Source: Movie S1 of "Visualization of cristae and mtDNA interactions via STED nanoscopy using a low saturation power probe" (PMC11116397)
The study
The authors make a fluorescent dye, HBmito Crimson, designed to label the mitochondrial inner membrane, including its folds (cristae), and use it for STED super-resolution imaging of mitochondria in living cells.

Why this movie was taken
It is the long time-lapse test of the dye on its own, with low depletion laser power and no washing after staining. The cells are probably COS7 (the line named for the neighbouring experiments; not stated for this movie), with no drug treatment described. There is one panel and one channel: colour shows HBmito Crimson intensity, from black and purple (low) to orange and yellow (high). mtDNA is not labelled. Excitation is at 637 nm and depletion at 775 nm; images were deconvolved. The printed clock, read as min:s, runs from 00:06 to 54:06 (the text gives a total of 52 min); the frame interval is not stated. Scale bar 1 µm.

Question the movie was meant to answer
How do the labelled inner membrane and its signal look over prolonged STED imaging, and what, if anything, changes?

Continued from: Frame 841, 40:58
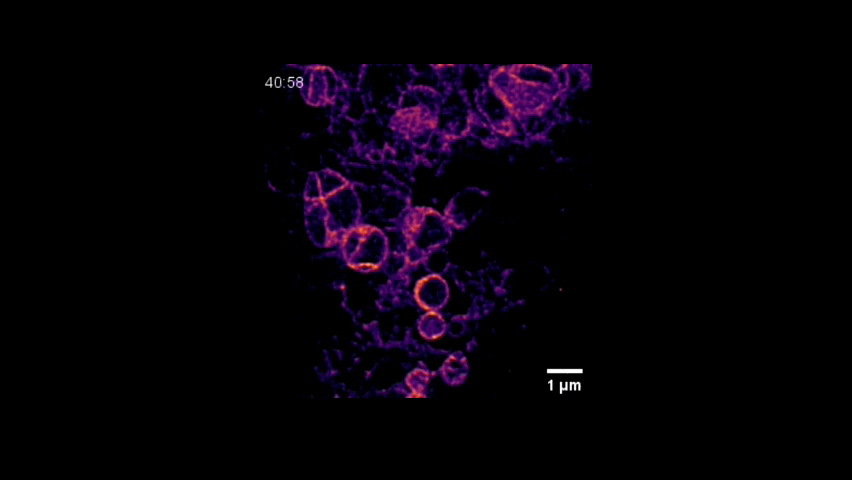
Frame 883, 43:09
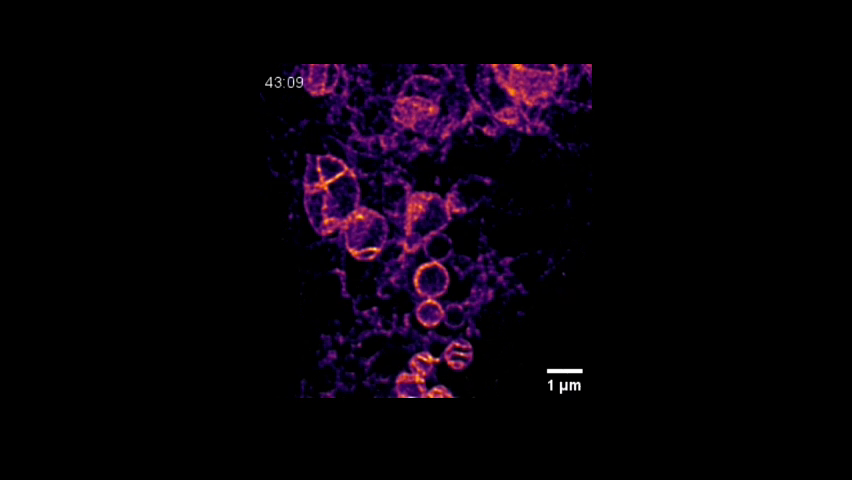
The swollen mitochondria still hold their size, while their remaining cristae turn, bow and spread without a clear further loss. In the lower-left mitochondrion the bridge and upper crista keep their crossing throughout, but the line running from the junction to the lower pole becomes a mottled band, probably a sheet tilting toward face-on view. That fits a broad partition better than a thin tube.

The former flask's oblique crista fades near 41:42, returns faintly by about 42:00, and gives way to a mottled patch filling much of the interior by 43:09, again more like a turning sheet than a clean loss. Its polar membrane stays bowed off the rim around a lens-shaped pocket that is most open after about 42:30; its edges therefore appear anchored while its centre is free to move.

Small round mitochondria near the lower edge show distinct parallel cross-bands from about 42:00, so stacked cristae still survive this late. The larger rimmed sphere above them stays empty, making real crista loss there more likely. HBmito Crimson dips at 41:42, then recovers field-wide; in that frame the brightest spot lies at the field edge, so display scaling explains the dip.

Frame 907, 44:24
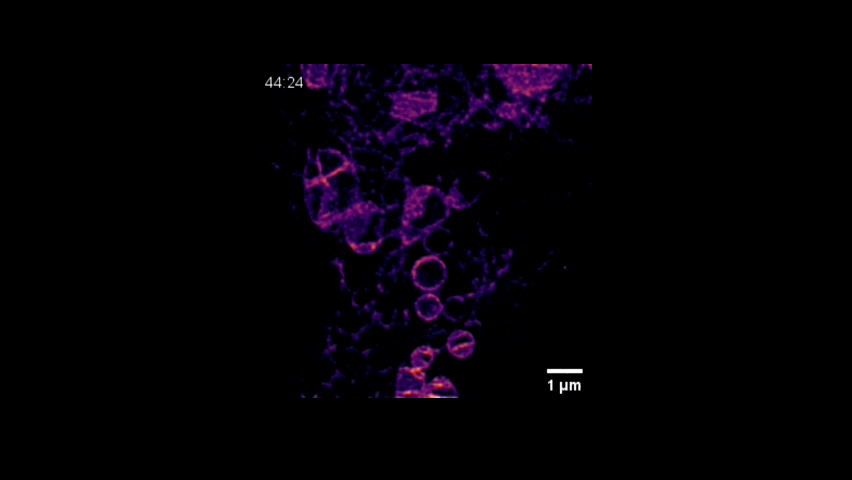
The mitochondria stay swollen at nearly constant size, and their surviving cristae mostly turn rather than disappear. A small round mitochondrion near the lower edge shows this best: its bands slope one way at 43:34 and the other by 44:12, still spanning it at 44:24. They turn together, so the whole organelle probably rotates or tilts, carrying its cristae as anchored sheets.

In the lower-left mitochondrion the crossing of bridge and upper crista holds. A band linking its lower pole to the former flask appears at 43:22, fades, and returns by 44:24; this could be overlapping membranes at a tight contact and does not establish fusion. The flask's lens-shaped polar pocket narrows and widens, then blurs at 44:24, so its inner membrane remains flexible. The teardrop's crowded folds still border open matrix, while the larger rimmed sphere stays empty, consistent with real crista loss.

HBmito Crimson falls, partly recovers at 43:59 and falls again field-wide, so focus or display scaling probably contributes more than bleaching alone.

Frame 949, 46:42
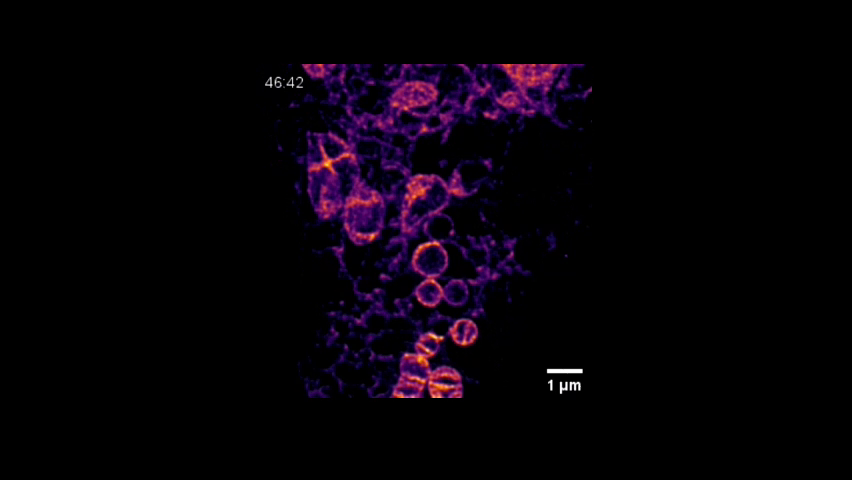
The mitochondria remain swollen at nearly constant size, while several keep well-organised cristae that turn within them. In the small round one near the lower edge, the sloping bands at 44:24 blur by 45:08, reappear as an oblique line at 46:17 and stand nearly along the cell's long axis by 46:42. This large reorientation without loss strengthens the case for whole-organelle rotation or tilt. Its larger neighbours, drifting further into view, show several parallel spanning cristae.

The lower-left mitochondrion keeps its bridge crossing. Its link to the former flask is gone by 45:08 and a dark gap separates them by 46:42, so that link was probably contact or overlap, not fusion. The flask's polar pocket persists intermittently, and a membrane now crosses near its opposite pole.

The near-empty mitochondrion beside the teardrop stays pointed, with dense membrane where it touches the teardrop and a far side that is sometimes open and sometimes faintly closed, so rupture can be neither shown nor excluded. A separate small ring below the teardrop keeps a thin, complete outline. HBmito Crimson rises everywhere at 46:42, including ER-like threads, so focus or display scaling is likelier than repolarisation.

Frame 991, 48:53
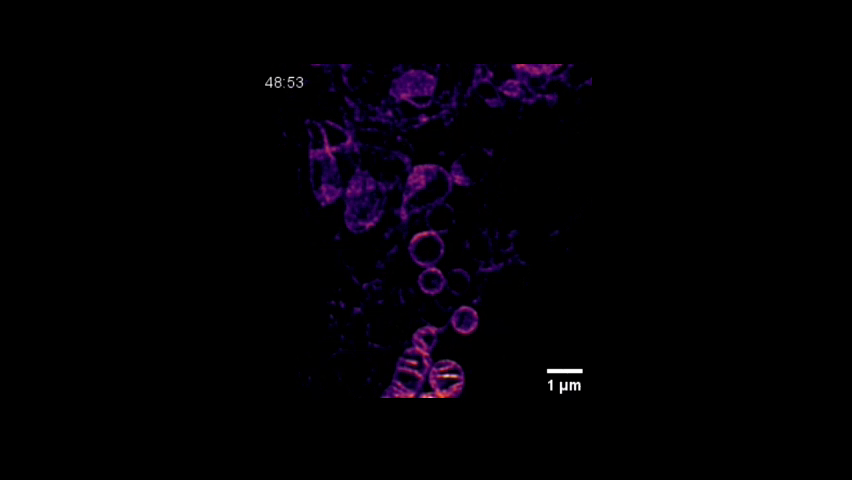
The mitochondria remain swollen at nearly constant size, and the best-ordered cristae now lie in those drifting into view at the lower edge. One is a rounded body about 1 µm wide, with straight parallel cristae across it throughout. Its neighbour shows a ladder of four or five widely spaced cross-membranes, most distinct from 47:38. These organelles probably entered the scanned field late and received less STED light, which would fit light dose as the driver of crista loss. They are already rounded, so swelling and crista loss need not keep pace.

The small round mitochondrion keeps an oblique band until about 48:03, then turns mottled by 48:34, as sheets tilting further would. The former flask loses its upper cross-membrane by 48:34 and fills with diffuse signal. The crossing in the lower-left mitochondrion and the teardrop's boundary between crowded folds and open matrix persist; the larger rimmed sphere stays empty.

HBmito Crimson dims by 48:03, rebounds at 48:34 and falls again, most visibly in ER-like threads; each frame is displayed against its own brightest spot, so neither bleaching nor dye release can be read from this.

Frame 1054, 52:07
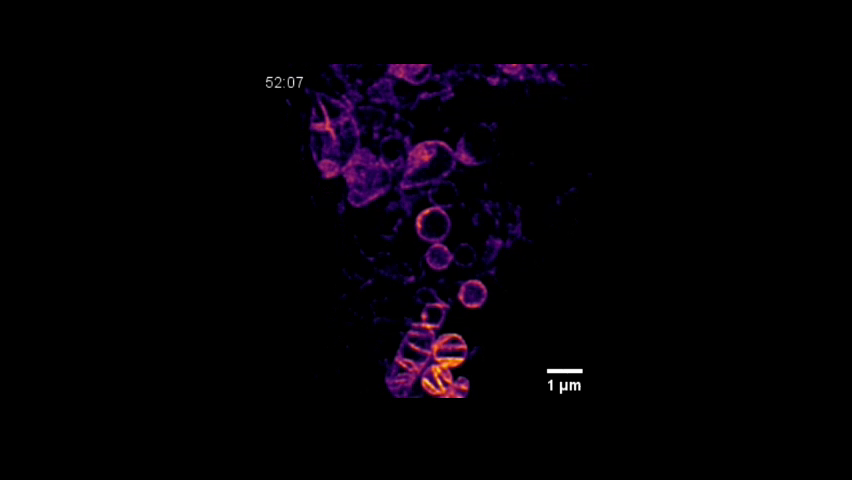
The mitochondria stay swollen at nearly constant size, but losing internal cristae and retaining HBmito Crimson remain separate properties. A tiny mitochondrion capping the ladder-like one shows a strong oblique crista at 49:24, then an open centre inside a labelled rim from 50:33 to 52:07. Detachment or merging into the rim is likely, though tilt is possible. The larger empty sphere likewise keeps its rim.

At the lower edge, the rounded body keeps straight spanning cristae with wide matrix between them, and a neighbour entering view has steep, converging ones. Both are among the brightest by 52:07, fitting a smaller light dose after late entry, though depth could contribute. The ladder's cross-membranes become oblique, probably by bending or turning.

The former flask stays mottled but becomes angular, so its envelope is deformable. The lower-left mitochondrion keeps its bridge crossing, and the teardrop its folds-to-matrix boundary. Signal dips from 50:33 and rebounds field-wide at 52:07, including ER-like threads, again favouring focus or display scaling over repolarisation.

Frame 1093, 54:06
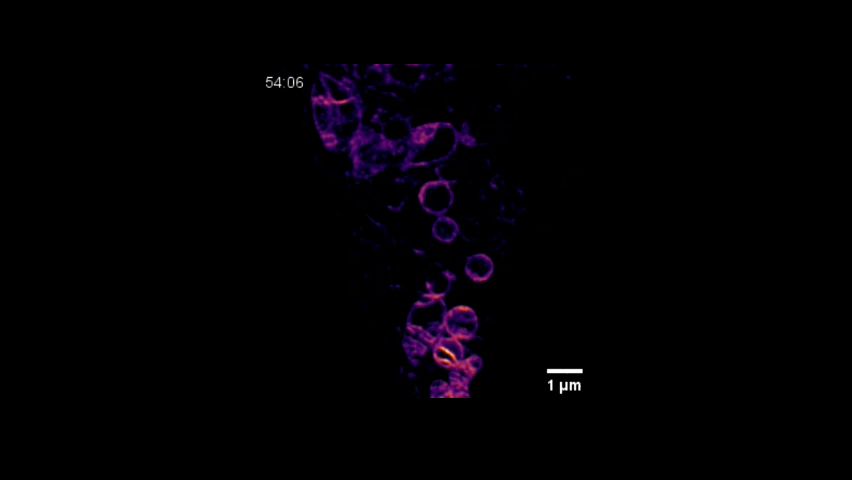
The mitochondria that came into view late now lose cristae order too, which would fit a smaller light dose delaying the damage rather than preventing it. The ladder-like one keeps its cross-membranes until 52:51; by 53:10 its upper half is open matrix, and by 54:06 folds are crowded at the lower end. This takes seconds with little change in width, so cristae probably detach or are pushed aside, though tilt could contribute. In the rounded body, the last straight crista shifts toward the upper rim after 52:51 and is gone by 53:35, perhaps merged into it. Its lower neighbour keeps two curved membranes.

The tiny capping mitochondrion's rim has gaps from 53:10, by rupture or tilt. The lower-left mitochondrion keeps its bridge, and the teardrop its folds-to-matrix boundary.

HBmito Crimson falls, rebounds at 53:35, then falls again on a display scaled frame by frame, so no net loss can be measured. Inner membranes therefore stay resolvable for 54 minutes, but in swollen, rounded mitochondria; without an unilluminated control, light damage remains an inference.

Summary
Mitochondria keep the respiratory chain on inner-membrane folds, the cristae, and pump protons across them to make ATP; HBmito Crimson shows these folds. At 00:06 the cell holds rods and a long tubule packed with cross-banded cristae. Individual mitochondria then dim relative to their neighbours at different times, evening out by about 01:50, as fine ER-like threads appear between them. Swelling and rounding follow: the long tubule shortens from about 6 to 3.5 µm between 02:11 and 07:42 while roughly doubling in width, so its matrix probably takes up water. By 15:31 most are spheres with cristae crowded at the poles or spanning open matrix. Three emptied or nearly emptied mitochondria then appear to break open, at about 15:31, 18:11 and 23:48, while neighbouring rims stay closed. Swelling reaches other mitochondria later, the narrow rod by 27:18 and the lower-edge mitochondrion by 31:47. From about 33:59 sizes hold nearly steady while surviving cristae bend, turn or occasionally vanish. Mitochondria drifting into view keep straight cristae until about 52:51, then lose order by 54:06. Light damage is the likeliest cause, but it is inferred.

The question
The movie answers this partly. The labelled inner membrane stays resolvable throughout: close bands at 00:06, single spanning cristae at 15:31, a bridged crista at 33:59 and 43:09, and rims with a few cristae at 54:06. The architecture does not stay normal. Mitochondria swell, round up and lose many cristae, mostly in the first 16 minutes, and some probably rupture. Some bands that fade later return, so part of the apparent loss is tilt. Signal can be compared between neighbours within a frame, but every frame is displayed up to nearly the same peak, so the movie cannot measure bleaching or total dye loss, and most field-wide dips and rebounds carry no biological meaning. Drift also replaces some mitochondria with others. In the same study, a spinning-disk movie of this dye keeps thin tubules for 3 minutes (Movie S2), whereas a STED movie with an added mtDNA dye shows cristae spreading apart within about a minute (Movie S6). This fits light dose but is not a matched control. Without an unilluminated or unstained control, light, dye and cell condition cannot be separated.

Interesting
1. Neighbouring mitochondria dim and swell at different times (00:43 to 01:50; 22:18 to 31:47). Each may have its own damage threshold, such as permeability-transition opening. I am confident of the asynchrony, not the mechanism. Test: image a spectrally separate potential dye, with and without cyclosporin A, varying light dose.

2. One swollen mitochondrion keeps a bridged crista from about 26:48 to 54:06, while most folds around it are lost or displaced. Certain junctions may resist swelling, perhaps through MICOS or OPA1. I am fairly sure the junction is real, but unsure what holds it. Test: correlative electron tomography, and the same imaging after MIC60 or OPA1 depletion.

3. ER-like threads gain signal relative to mitochondria from about 01:27, as mitochondria dim. With other dyes, light-stressed cristae leak dye into the cytoplasm (PMC9907107); released HBmito Crimson may likewise enter other membranes and lose mitochondrial specificity. I am moderately sure of the relative gain and unsure of the threads' identity. Test: co-image an ER marker with fixed display scaling, and depolarise mitochondria with FCCP without STED light.

4. The former disc's rim gaps within one frame at 15:31 and its edges draw back over minutes. I am fairly sure the outline opens, less sure that it is rupture rather than tilt. Test: 3D STED with outer-membrane and matrix markers, to see whether matrix protein escapes at that moment.

